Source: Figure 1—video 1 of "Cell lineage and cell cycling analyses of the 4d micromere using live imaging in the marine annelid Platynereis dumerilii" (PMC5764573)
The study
The authors follow cell lineages and cell cycling in living embryos and larvae of a marine worm, using confocal time-lapse imaging and a fluorescent cell cycle reporter they built for this species.

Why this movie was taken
It is part of the first characterisation of the reporter. A wild-type embryo was injected at the one-cell stage with two mRNAs. Red is HistoneH2A-mCherry, a continuous label of nuclei and chromosomes. Green is mVenus (a yellow protein shown as green) fused to amino acids 1-147 of the worm's Cdt1, a piece carrying a signal for cell-cycle-dependent destruction. Single merged panel. Arrowheads with letters mark one followed cell (ab) and its descendants. Imaging starts around 6.5 h after fertilization, one time point every 4 min, for about 2 h; the printed clock (hours:minutes) runs from 00:00 to 01:40. Some movie frames are repeats. No scale bar is visible in the first and last frames.

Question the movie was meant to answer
How does the green signal behave, in level and location, as individual cells go through the cell cycle, and how does it compare between cells?

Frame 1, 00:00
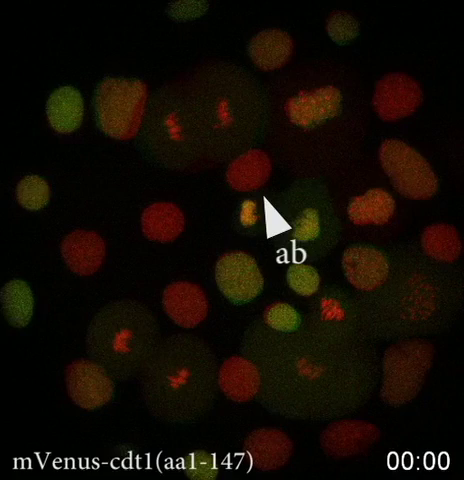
This is a living *Platynereis* embryo in spiral cleavage, when blastomeres of different sizes divide fast and out of step. Cdt1 helps load the replicative helicase onto origins before S phase. In other animals it is destroyed once replication starts, by the CRL4-Cdt2 ubiquitin ligase acting on Cdt1 bound to PCNA, which prevents a second round of licensing [PMC8155957]. The mVenus-Cdt1(1-147) fragment probably carries such a degron, so its level reflects synthesis from the injected mRNA minus destruction. HistoneH2A-mCherry independently shows each cell's chromosomes.

The cells are already spread across the cycle. Several round interphase nuclei have histone label but almost no mVenus, including the one nearest the arrowhead tip, apparently ab; these are probably in S phase or only just past it. Others hold strong nuclear mVenus and could be in G1 or G2. One large, lobed nucleus with granular chromatin also holds it and could be either entering or leaving mitosis; one time point cannot tell. Cells with condensed or separating chromosomes show mVenus diluted through the cytoplasm, as expected after nuclear envelope breakdown: dispersed, not necessarily destroyed. Two compact nuclei beside the arrowhead, perhaps new sisters, have mVenus concentrated inside, suggesting renewed nuclear import. Following ab will test this order; differences in mRNA inheritance could also affect brightness between cells.

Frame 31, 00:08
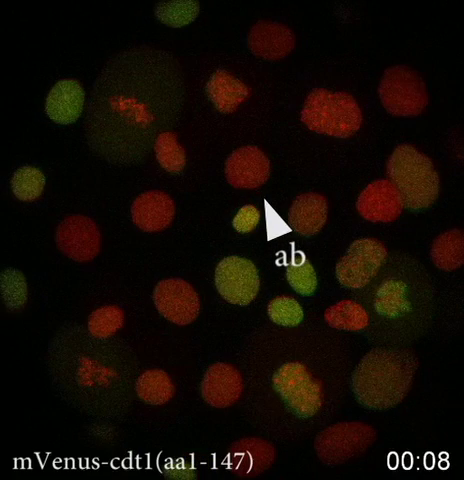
Newly divided cells re-import mVenus-Cdt1 and then quickly clear it. The paired cells with separating chromosomes at 00:00 have compact, mVenus-positive nuclei by 00:04, and most of these have enlarged and lost much of the signal by 00:08. The cytoplasm does not brighten in return, so destruction is more likely than export. If PCNA-coupled degradation is responsible, S phase starts within minutes of mitosis, leaving little or no G1, as in other fast-cleaving embryos.

The large granular nucleus is leaving mitosis: it swells by about a third and loses roughly half its mVenus.

Two other nuclei with moderate mVenus do enter mitosis, releasing it around condensed chromosomes, so reporter can be present in G2. The apparent ab nucleus gives the first sign of how it gets there: its faint mVenus has risen by about half while its histone signal has hardly changed, so destruction has probably already eased.

Of the two compact nuclei beside the arrowhead, the larger loses its signal while the smaller gains some, perhaps because it delays S phase. The bright central nuclei, one as large as ab's and two smaller, also gain a little, as expected if they make reporter without destroying it, in slow cycles or prolonged G1.

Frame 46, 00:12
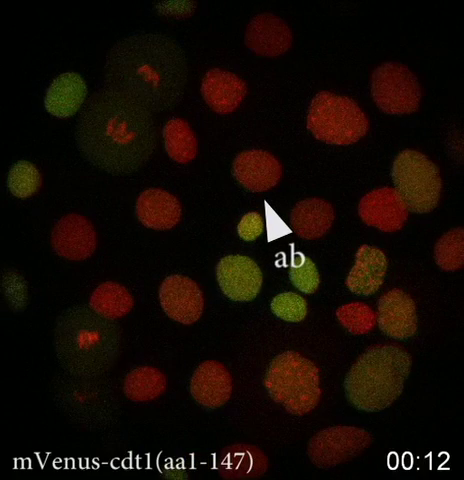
Mitosis disperses mVenus-Cdt1 but does not destroy it. The two cells with condensed chromosomes at 00:08 have now separated their chromatids, though one sister set in the second cell is largely out of focus. Their forming daughters still carry a dim cytoplasmic haze of mVenus, so both sisters inherit reporter.

A cell slightly further along shows the next step. At 00:08 its lobed chromatin was already concentrating mVenus within a hazy cytoplasm; now the nucleus is smooth and rounded, the haze is gone and the nuclear signal is lower. This fits import by the rebuilt envelope, with destruction probably starting almost at once. The reassembling nucleus of the largest recently divided cell swells by a third and loses about 40% of its mVenus, again pointing to early S phase.

Beside the first of these cells, a previously smooth nucleus becomes granular and shrinks while its mVenus inches up, probably prophase with reporter rebuilt in G2. The ab nucleus and its neighbour on the far side keep gaining reporter at the same pace, each now about double its starting level. In other animals, reporters carrying a Cdt1 PIP degron reappear at the S-to-G2 transition [PMC11564245], so both cells are probably already past S phase. The central nuclei continue to brighten.

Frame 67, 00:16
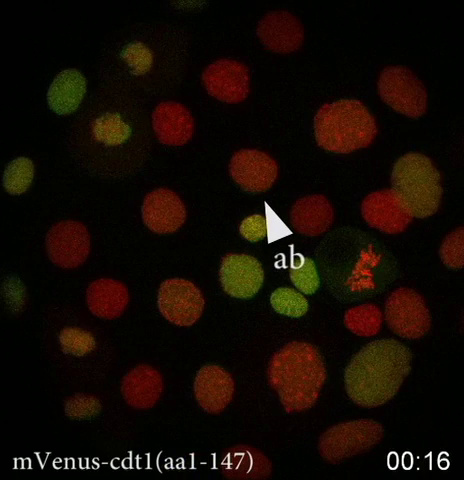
Four daughter nuclei re-import mVenus-Cdt1 within one 4-min interval. The two pairs of separated chromatids seen at 00:12 are now compact nuclei holding mVenus, and the surrounding haze has faded as the nuclear signal appears. This supports recapture of inherited protein over a burst of new synthesis. The larger pair is still lobed, probably because envelope-wrapped chromosomes are still merging, while the other pair is already smoother.

The granular nucleus near the bright central cells was indeed in prophase. Its chromosomes are now condensed and roughly aligned, and mVenus fills the cell, showing that the envelope has opened. The reporter it built up before mitosis was released, with no sign of abrupt destruction.

Just beside this cell, a moderately labelled nucleus has enlarged slightly and lost mVenus, as has the speckled nucleus of the largest cell, consistent with S-phase degradation. The second big speckled nucleus, in the large cell near ab, has passed its minimum and is regaining reporter. The ab nucleus also continues its steady climb, to more than twice its level at the start, which fits accumulation in G2. The central nuclei keep gaining reporter.

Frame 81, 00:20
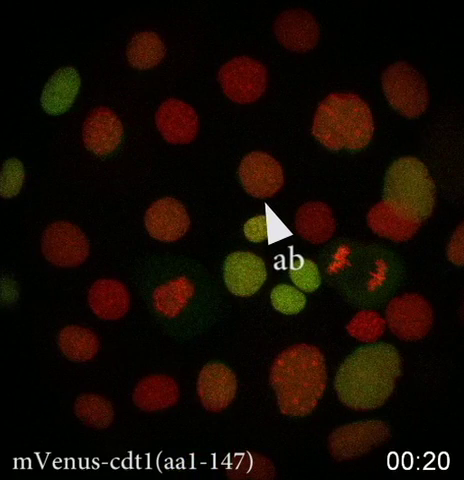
The four daughter nuclei that recaptured mVenus-Cdt1 at 00:16 have now lost most of it. All four are rounder and smoother, and the larger pair has swollen clearly. The surrounding haze has also faded, which fits destruction better than export. In these cells import and clearance take only a few minutes, so any G1 is probably very short.

The cell beside the bright central nuclei has gone from aligned chromosomes to two separated chromatid sets, while mVenus still fills its cytoplasm. Anaphase therefore does not trigger its immediate loss, arguing against strong APC/C-driven destruction of this fragment.

On the other side of that bright cluster, a nucleus with only moderate mVenus has entered mitosis: its chromatin is condensing and reporter now spreads through the cell. Modest reaccumulation can therefore precede division. The ab nucleus is intact and has risen to almost three times its starting mVenus, matched step for step by its neighbour on the far side, so both are probably in G2 and heading for mitosis close together. The central nuclei, already far brighter, keep gaining reporter as well.

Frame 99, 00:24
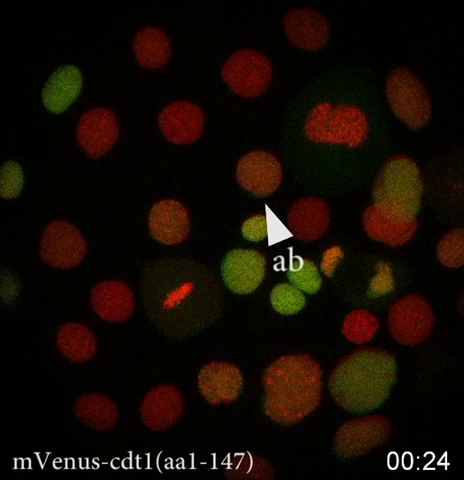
Mitotic entry releases mVenus-Cdt1 again, this time in a large cell near ab. At 00:20 its nucleus was speckled, notched and moderately labelled; now its chromatin is condensed and reporter hazes the cytoplasm, so the envelope has opened. This nucleus was itself rebuilding after a mitosis at 00:00, so the cell has gone from one mitosis to the next in about 24 min. Its mVenus fell to a minimum at about 00:08 and then climbed until entry, the course expected of a brief S phase followed by G2. Its chromatin was speckled throughout, so speckling alone does not mark prophase. A second large speckled nucleus across the embryo has turned from losing mVenus to gaining it and may follow. Its smaller neighbour has turned granular and notched with reporter inside, probably prophase.

The cell beside the bright cluster has moved from condensing chromatin to a tight metaphase plate in 4 min, its reporter still dispersed. The anaphase cell has formed two compact telophase nuclei that concentrate mVenus as its haze dims, repeating the recapture seen earlier.

Several outlying interphase nuclei lose their remaining mVenus, probably through S-phase destruction. ab stays intact and keeps gaining reporter; the central nuclei brighten further.

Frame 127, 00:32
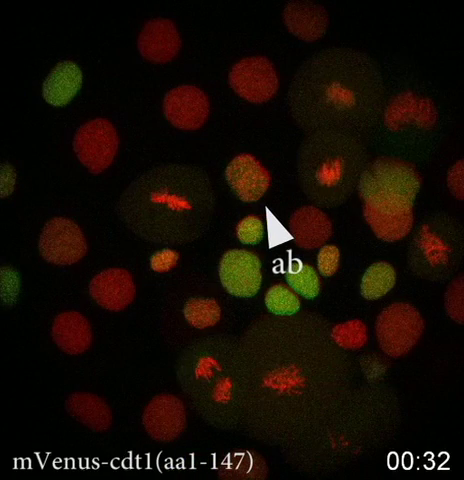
Cells that had rebuilt moderate nuclear mVenus-Cdt1 now enter mitosis in a loose wave, so in these lineages such nuclei were probably in G2. The cell level with ab on its far side goes from smooth nucleus to metaphase in 8 min. The big speckled nucleus and its granular neighbour reach metaphase and anaphase respectively, and two outer cells also condense. All of them disperse the reporter as a cytoplasmic haze. The large cell beside ab has completed chromatid separation and is pinching in two, with haze in both halves.

The tight-plate cell has divided unequally. Its smaller daughter forms a smaller nucleus that looks richer in mVenus, perhaps only because inherited protein is packed into less volume.

The sister nuclei beside the bright cluster have held mVenus for about 8 min since telophase, longer than the fast-clearing daughters, so post-mitotic S-phase entry probably varies between lineages.

ab itself is now granular, irregular in outline and richer in mVenus, probably late G2 or early prophase. The small central nuclei stay bright.

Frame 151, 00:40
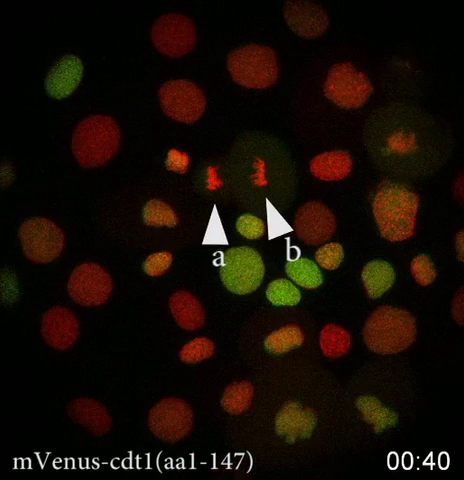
Ab completes the sequence predicted for it. Its granular, moderately mVenus-rich nucleus was indeed close to mitosis: within 4 min ab reaches metaphase, and by 00:40 its chromatids have separated into a and b. mVenus-Cdt1 is dispersed through both forming daughters, so each should inherit reporter. The cleavage looks unequal, with b taking the larger share of cytoplasm. The cell on ab's far side also divides unequally; both its new nuclei now concentrate mVenus as its haze fades.

The wave of divisions gives way to a wave of recapture. In the largest dividing cell, one reforming nucleus is still lobed yet already mVenus-rich. The large cell's daughters beside ab are further along: their nuclei have rounded and lost most signal within about 4 min, consistent with early S-phase destruction.

The tight-plate cell's apparent larger daughter has cleared mVenus, while the smaller retains it. Packing alone therefore seems insufficient; delayed S-phase entry in the small cell is likely. The central nuclei stay bright.

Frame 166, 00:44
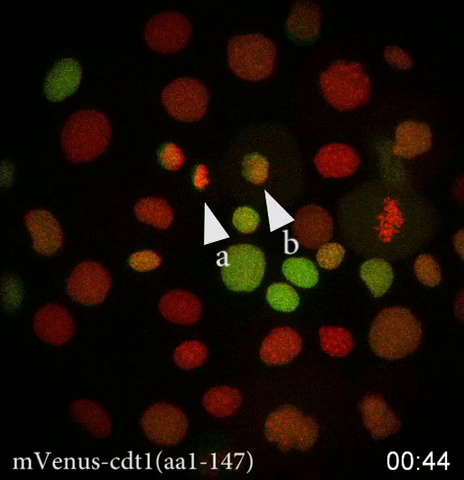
Daughters a and b return to interphase at different speeds. The larger, b, has rebuilt a rounded nucleus in 4 min and concentrated its inherited mVenus-Cdt1 there as its haze fades. The smaller, a, still has compact chromatin, but mVenus is already concentrated on it, at nearly b's intensity. (Its one-sided look is shared by the neighbouring small nucleus and is probably embryo movement.) So a lags in decondensing its chromatin more than in recapturing reporter.

In the large dividing cell's lobed nucleus and its lobed neighbour, mVenus has dropped sharply before either becomes round. Destruction, and perhaps S phase, therefore need not wait until the chromosome compartments have fully merged. Nearer the bright cluster, an elongated post-mitotic nucleus has also rounded and cleared.

On b's far side, a large granular nucleus has entered mitosis, spreading through the cell the mVenus it had been gaining since about 00:20. Another granular nucleus farther out has instead lost mVenus without condensing, so granularity alone does not identify prophase; rising reporter is the better clue. The central nuclei keep brightening.

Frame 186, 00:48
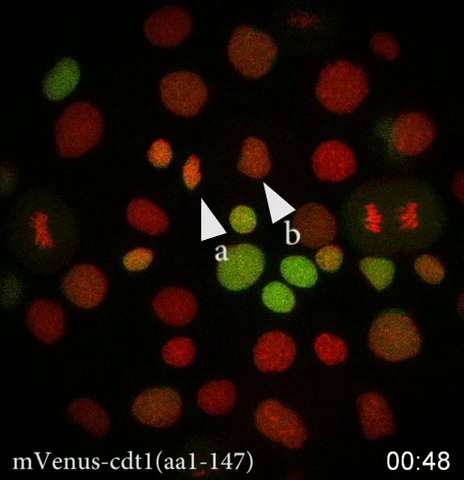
Sisters a and b now run visibly out of step. In b, the larger, more than half of the mVenus-Cdt1 concentrated at 00:44 is gone, while its nucleus has enlarged and is still irregular. The surrounding haze has faded too, so destruction fits better than export, and S phase has probably begun within minutes of division. In a, the compact chromatin has opened into a small elongated nucleus that holds its reporter undiminished, so the same interval that cleared b brought no clearance in a. The next intervals will show whether a enters S phase later than b.

The large cell beyond b reaches anaphase with mVenus still spread through its cytoplasm, again showing that chromatid separation does not trigger abrupt loss. A moderately labelled outer cell on the opposite flank goes from an intact nucleus to a metaphase-like plate in 4 min, and another peripheral cell also condenses.

The lobed daughter nuclei of the largest dividing cell become smoother and dimmer in mVenus, while a few large interphase nuclei gain slightly, perhaps approaching G2. The central nuclei stay bright.

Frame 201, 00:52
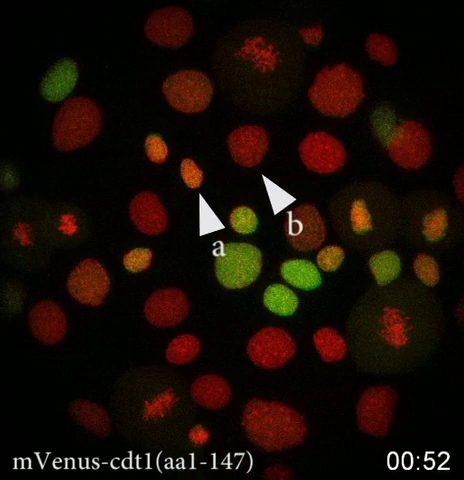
Sisters a and b have now separated in reporter behaviour. b's nucleus has rounded and swollen and has lost nearly all its mVenus-Cdt1, consistent with S phase. The smaller a has smoothed into a compact oval but keeps its reporter, as does the small nucleus beside it. Delayed S-phase entry, and so a longer G1, probably explains a's retention, although slower import or nuclear growth could contribute.

Three large cells on different sides of the embryo enter mitosis together. Their intact, moderately mVenus-rich nuclei become condensed chromosomes within 4 min, and the reporter spreads through each rounded cell. This supports the G2 reading of at least some large nuclei with rising signal.

The large anaphase cell beyond b has reached telophase, and mVenus gathers on both compact chromatin masses as its haze fades. On the opposite flank, the metaphase cell has separated its chromatids and appears to be pinching unequally. Its reporter remains dispersed, so recapture probably awaits envelope reassembly. The central nuclei stay bright.

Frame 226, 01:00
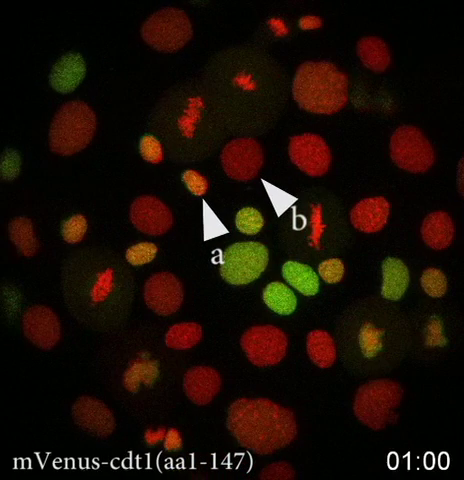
Sister cells again differ in how long they keep mVenus-Cdt1, and the difference follows division asymmetry. Small a still holds its reporter 20 min after ab's chromatids separated, slightly richer than when its nucleus formed, whereas b's larger, round nucleus is nearly empty, at its lowest level so far. The unequal division on the opposite flank repeats this: both daughters gather reporter by 00:56, but by 01:00 the larger has lost much of it while the smaller retains it. Delayed S-phase entry in small daughters is the likely cause. By contrast, the two telophase daughters of the large cell beyond b have both rounded up and cleared theirs within 8 min.

The three large cells that entered mitosis together have advanced at slightly different rates. Two have reforming nuclei concentrating mVenus, whereas the cell farthest past b has only just separated its chromatids and its reporter is still dispersed.

Three further cells with moderate nuclear mVenus have reached metaphase or nearly so, releasing it as haze, again fitting G2 reaccumulation. One of them is the larger sister of the tiny bright central nucleus: it cleared its reporter early in the movie, rebuilt it slowly and now divides, while its tiny sister has only grown brighter. The nucleus beyond b that keeps gaining reporter may follow.

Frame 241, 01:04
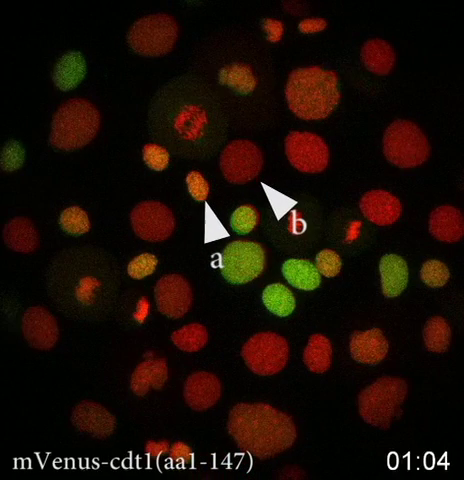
Two of the three cells last seen at metaphase have now separated their chromatids, and both seem to be dividing unequally. The cell between b and the far flank has a larger and a smaller half, each still filled with dispersed mVenus-Cdt1. The cell on the opposite side has a large, hazy daughter and a small one with compact chromatin and little cytoplasm. The third cell has not separated: its chromosomes form a ring, probably a metaphase plate that has tilted to face the viewer as the spindle rotates, although very early anaphase cannot be excluded.

The cell farthest past b moves from separated chromatids to a lobed nucleus rich in mVenus while its haze fades, so envelope rebuilding and import again take about 4 min. Three other post-mitotic nuclei swell and lose reporter, one while still lobed, again suggesting destruction soon after import.

Small a keeps its mVenus about 24 min after ab's division, or slightly less, while b stays low. The large nucleus beyond b gains slightly but remains intact. The central nuclei stay bright.

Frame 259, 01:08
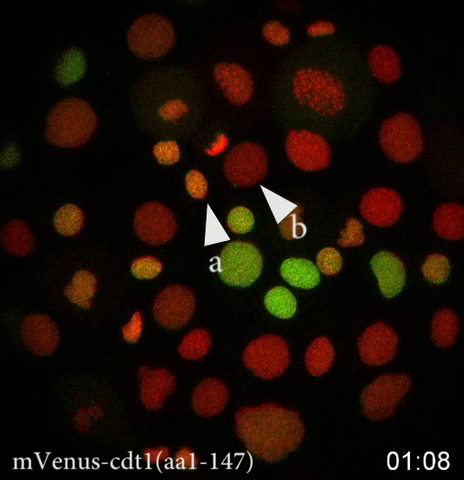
The large cell beyond b enters mitosis, confirming that its slowly rising mVenus-Cdt1 marked G2. Its intact nucleus becomes a field of condensed chromosomes, and the reporter floods its cytoplasm within 4 min. A peripheral cell on the opposite side also condenses its chromatin amid dispersed reporter.

The cell with ring-shaped chromatin has divided unequally, so it was indeed at metaphase or very early anaphase. Its larger daughter already shows mVenus on its chromatin despite the remaining haze, whereas the smaller daughter's chromatin is still compact with little reporter. The unequal pair on the flank shows the same order: the larger daughter has a lobed, mVenus-rich nucleus, while the smaller is only starting to recover it. As in a and b, nuclear rebuilding or import thus seems slower in small daughters, so later reporter loss there may not reflect delayed S phase alone.

Still, a retains its reporter about 28 min after division, too long for slow import to explain alone. b stays low and the central nuclei stay bright.

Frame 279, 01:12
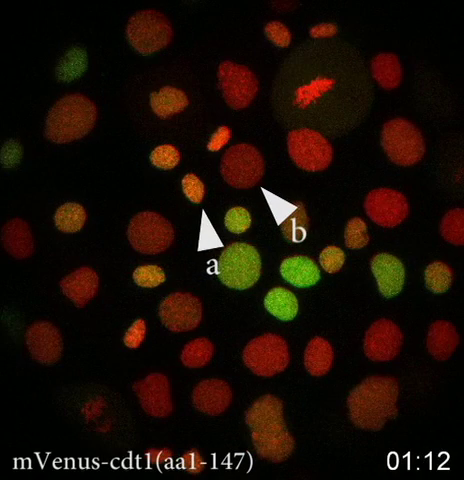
The embryo's newest daughters are rebuilding nuclei and sorting into fast and slow clearers of mVenus-Cdt1. In the flank pair, the larger daughter's lobed nucleus has lost most of its reporter within 4 min of recapturing it, while its small sister has only now formed a smooth oval nucleus that is still gaining reporter. The former ring-chromatin cell runs one step behind: its larger daughter has a swollen, mVenus-rich nucleus as the haze fades, and its smaller daughter's chromatin is opening and importing. Sister asynchrony thus begins with slower nuclear rebuilding, and delayed S-phase entry probably extends it. Small a still holds its reporter about 32 min after division, while b, though still dim, has almost doubled its mVenus since 01:00, so b is probably past S phase.

The large cell beyond b has gathered its scattered chromosomes into a metaphase plate, with mVenus still dispersed, so alignment does not trigger destruction. Two big outer nuclei, one now bilobed and one notched, hold moderate reporter inside intact outlines; they may be approaching mitosis, with centrosomes perhaps indenting the envelope. The central nuclei stay bright.

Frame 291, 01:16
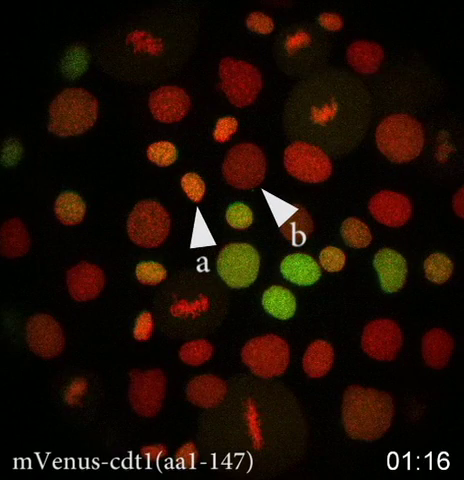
The large cell beyond b completes an unequal division: its metaphase plate has become two well-separated chromatid sets, in a large and a small hazy daughter already bounded apart. mVenus-Cdt1 is still cytoplasmic in both, though slight overlap with the compact chromatin may mark the first recapture.

Three more intact nuclei reach mitosis within 4 min. The bilobed outer nucleus is now an edge-on metaphase plate in a large, reporter-filled cell, confirming its predicted entry, while its notched neighbour has become smoother but stays intact, so an irregular outline is a weak predictor of timing. The other two are a nucleus on the opposite flank and one beside the bright cluster. The latter looked only modestly labelled, yet its mVenus had climbed more than threefold since 00:44; the rise, not the absolute level, marks the approach to division.

The former ring-chromatin cell's larger daughter has rounded and cleared most of its reporter within 4 min, while its smaller sister still retains it. Small a likewise keeps its mVenus about 36 min after division, again favouring a longer G1, whereas b goes on rising slowly, to about twice its 01:00 level. The central nuclei stay bright.

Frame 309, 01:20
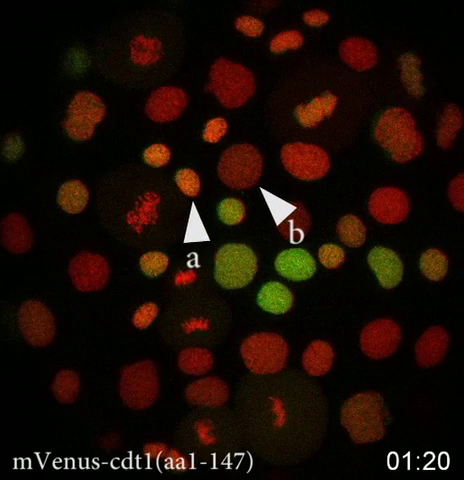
Two more unequal divisions reach anaphase. The cell beside the bright cluster separates its chromatids into a large, hazy half and a small one with little cytoplasm, and the outer metaphase plate splits similarly between unequal halves. mVenus-Cdt1 remains dispersed in both larger halves, again showing that it outlasts chromatid separation.

The daughters of the large cell beyond b both recapture reporter within 4 min. The larger has a lobed, mVenus-rich nucleus and fading haze, while its small sister is already smoother and has imported reporter too. Slow nuclear rebuilding is therefore not a general feature of small daughters, which strengthens delayed S-phase entry as the reason others retain signal.

Near a, a granular nucleus becomes tangled, condensed chromosomes in faint haze. Its mVenus was only modest but had tripled since 00:52, so a high absolute level is not required for mitotic entry. b follows a similar slow rise, now at well over twice its 01:00 level. Two large nuclei on opposite flanks become deeply notched but stay intact, perhaps in prophase. Small a keeps its reporter about 40 min after division, and the central nuclei stay bright.

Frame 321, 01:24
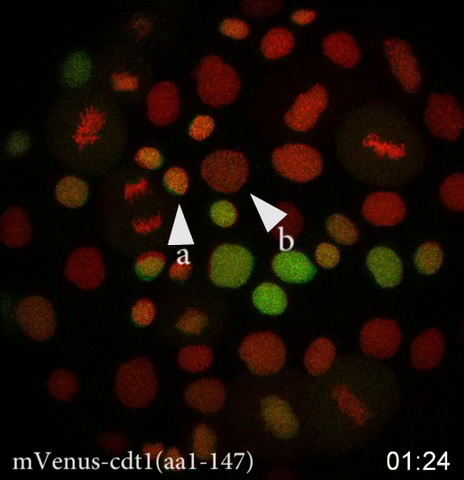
The notched, moderately mVenus-rich nuclei on opposite flanks were indeed close to mitosis: both envelopes have opened, leaving condensed chromosomes in reporter-filled cells. A large granular nucleus near the dividing outer cell also reaches a metaphase-like state, again fitting G2 reaccumulation. The weakly labelled cell near a has separated its chromatids with only faint haze, so low mVenus did not stall its mitosis.

Cells farther along recapture reporter. In the outer unequal division, the larger daughter now has an oval, mVenus-rich nucleus as its haze fades; beside the bright cluster, the larger daughter is still lobed.

Beyond b, the larger daughter loses about half of its signal while still elongated and lobed. Its apparent small sister rounds up and loses a similar share, so small size alone does not guarantee retention; lineage may also set S-phase timing. Small a keeps mVenus about 44 min after division (the signal's offset at its edge is probably embryo movement). b's mVenus, still dim, has now nearly tripled since 01:00 in a smooth, intact nucleus, the course other nuclei followed before mitosis. The central nuclei remain bright.

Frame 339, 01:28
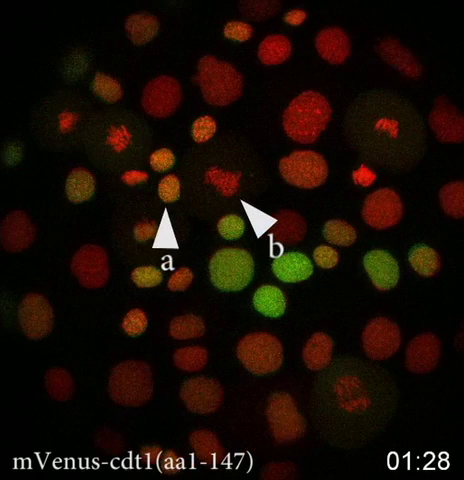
Daughter b enters mitosis about 48 min after ab's chromatids separated, while its sister a is still in interphase. b's nucleus becomes condensed chromosomes within 4 min, with only a faint mVenus-Cdt1 haze. b had therefore finished S phase and spent G2 slowly regaining reporter: its nuclear mVenus nearly tripled from 01:00 to 01:24, yet reached only about half of what ab held before dividing. A dim nucleus can thus be in G2, so trend tells more than level. Small a still holds its reporter, so its cycle is clearly longer; prolonged G1 remains the likeliest reason.

Both flank cells have separated their chromatids. The one beyond b divides unequally, leaving compact chromatin in its small daughter and dispersed reporter in the large one. In the weakly labelled division near a, one daughter begins recapturing mVenus while the other's chromatin stays compact. The larger daughters of the outer division and of the one beside the bright cluster lose much of theirs as their nuclei smooth or swell, consistent with S-phase destruction. The central nuclei stay bright.

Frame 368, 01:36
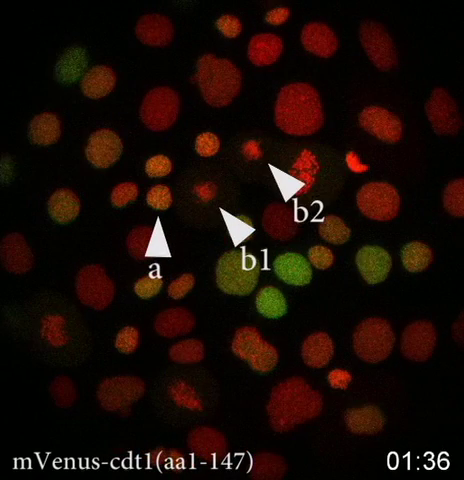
Daughter b completes its chromatid separation about 56 min after ab's, forming b1 and b2. b goes from condensed chromosomes at 01:28 to a plate at 01:32 and two compact sets at 01:36, amid a faint mVenus-Cdt1 haze; recapture is not yet clear. Small a remains in interphase. Its reporter looks about a fifth dimmer than at 01:32, but the never-dividing central nuclei dim by much the same fraction in this frame, so depth or focus is the likely cause and there is no sign that a has begun S phase.

Several moderately labelled nuclei enter mitosis, including the one beside b2, whose mVenus had risen more than threefold since 01:00 and which becomes granular before its chromosomes condense and its reporter disperses. This again fits G2 reaccumulation followed by envelope opening.

In the two flank divisions, the larger daughters recapture mVenus within 4 min. Beyond b, the larger daughter's nucleus then swells and dims, while its small sister's chromatin stays compact. Slow nuclear rebuilding therefore does contribute to sister asynchrony in some lineages. The brightest central nuclei still retain reporter.

